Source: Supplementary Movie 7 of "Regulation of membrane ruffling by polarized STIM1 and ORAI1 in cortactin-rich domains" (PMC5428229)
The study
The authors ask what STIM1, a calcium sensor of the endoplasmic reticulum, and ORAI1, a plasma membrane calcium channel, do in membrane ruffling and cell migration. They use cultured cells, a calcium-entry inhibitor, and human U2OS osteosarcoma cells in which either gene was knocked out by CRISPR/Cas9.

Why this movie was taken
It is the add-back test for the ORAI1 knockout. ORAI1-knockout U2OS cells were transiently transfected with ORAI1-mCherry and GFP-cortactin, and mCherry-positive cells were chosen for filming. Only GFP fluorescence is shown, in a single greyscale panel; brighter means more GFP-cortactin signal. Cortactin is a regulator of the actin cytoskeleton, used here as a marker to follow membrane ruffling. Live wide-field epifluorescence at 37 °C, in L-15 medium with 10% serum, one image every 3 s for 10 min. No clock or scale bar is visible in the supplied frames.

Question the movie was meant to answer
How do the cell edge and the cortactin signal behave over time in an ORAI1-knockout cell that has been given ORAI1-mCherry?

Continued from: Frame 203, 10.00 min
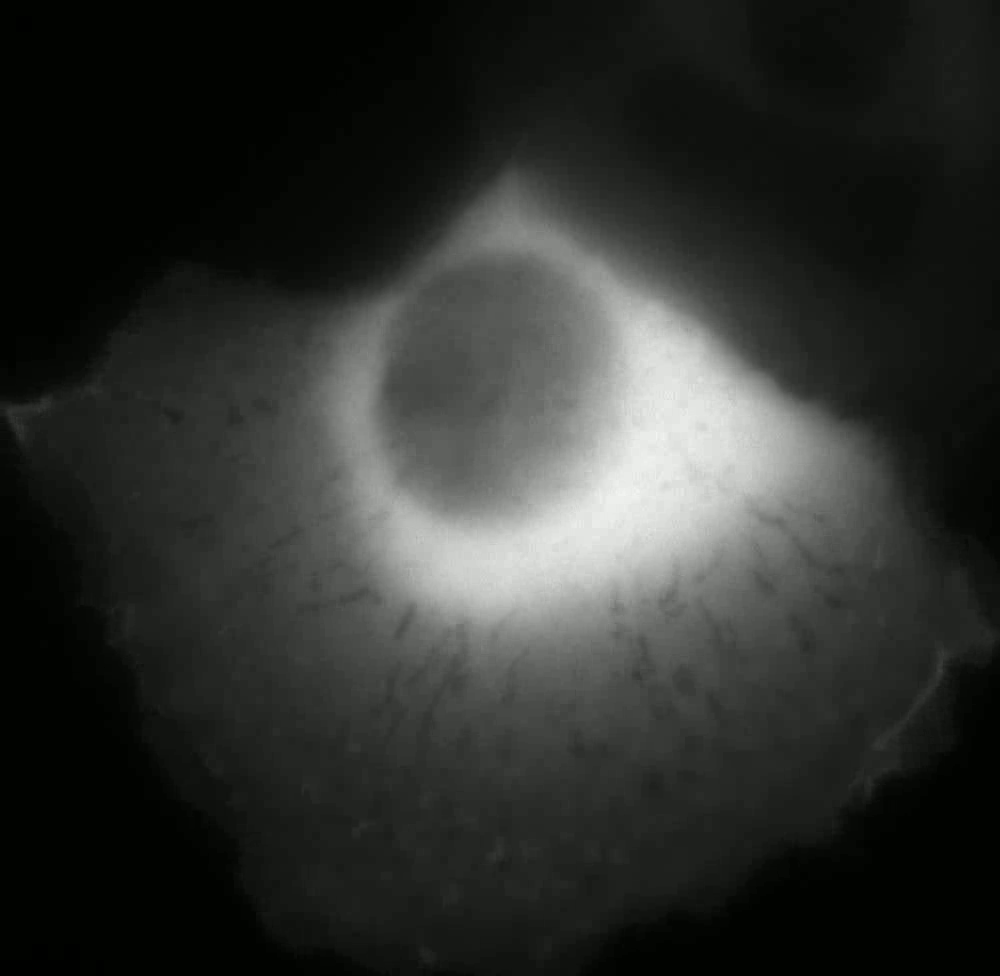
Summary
STIM1 senses falling calcium in the endoplasmic reticulum and opens ORAI1 to let calcium in. At the cell edge, Arp2/3 builds branched actin, which cortactin binds and stabilises. How the two connect is not visible here.

This ORAI1-mCherry cell ruffled throughout the 10 min. Thin, cortactin-poor sheets pushed out, then withdrew or stalled, and cortactin then often gathered in lines or folds that dissolved within tens of seconds. The lobe beside the nucleus advanced until about 1 min, withdrew by 1.49 min and re-extended by about 1.8 min; by 2.08 min its upper margin was drawing back again while its lower margin advanced. The side below it advanced by 2.62 min and retracted by 3.42 min. Between the far tip and the opposite corner, a sheet folded into a star-shaped patch by 5.35 min and the thin membrane beside it collapsed by about 5.8 min; another ruffle cycle ran from 6.78 to 7.72 min. A long, taut cortactin line formed there at 8.86 min, and membrane had spread past it by 9.95 min. The nucleus stayed in place, so the edge was remodelled without clear net migration.

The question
In this ORAI1-knockout cell given ORAI1-mCherry, the edge protrudes, folds and retracts repeatedly, and cortactin appears in short-lived patches that move around the margin. The movie answers the descriptive question clearly: compare the lines at 2.08 min, the folded patch at 5.35 min, their dispersal and relocation by 7.72 min, and the line with membrane beyond it at 10.00 min. It answers the rescue question only partly. The companion knockout movie (Supplementary Movie 6) shows a much quieter cell: its edge shifts by about 2 pixels in 30 s, against 5 to 8 here and 4 to 5 in the wild-type movie (Supplementary Movie 3), with only sparse cortactin lines. The knockout and add-back nuclei are about the same size in pixels, so scale alone is unlikely to explain their difference. That supports rescue, and in later work ORAI1-knockout U2OS cells had smaller lamellipodia, and stable ORAI1 expression restored calcium entry and directed movement [PMC7171199]. But this is one cell per condition, cell shape differs, and neither calcium entry nor the mCherry signal is shown. Folded membrane can also brighten cortactin lines in wide-field images.

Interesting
First, cortactin is often brightest where the edge withdraws or has just stopped (2.08, 4.21, 7.43 and 8.86 min) and weak in new sheets. Along the measured margin, about 12% of moderately retracting edge carried a clear cortactin ridge, against 3 to 4% of moderately advancing edge, and enrichment followed retraction by about 12 s, although the correlation is weak (about 0.26 in size). It may mark ruffling more than advance. I am fairly confident of the pattern, less so of recruitment. Co-imaging a membrane or volume marker in TIRF or confocal, then taking the cortactin ratio, would separate recruitment from folding.

Second, sheets often withdraw to, and restart from, an inner boundary (1.49, about 1.7 and 9.95 min), perhaps set by adhesions or actin arcs. Confidence is moderate for the boundary, low for its cause. Paxillin and F-actin imaging, plus myosin inhibition, would test this.

Third, neighbouring edges alternate between protrusion and retraction while the nucleus stays put (2.62, 3.42 and 4.21 min), perhaps through competition for actin regulators, or membrane tension. Confidence in this explanation is low. Edge-velocity cross-correlation across many cells, with tension reporters or local Rac photoactivation, could test it; a membrane-tethered calcium sensor would show whether calcium entry tracks active sites.

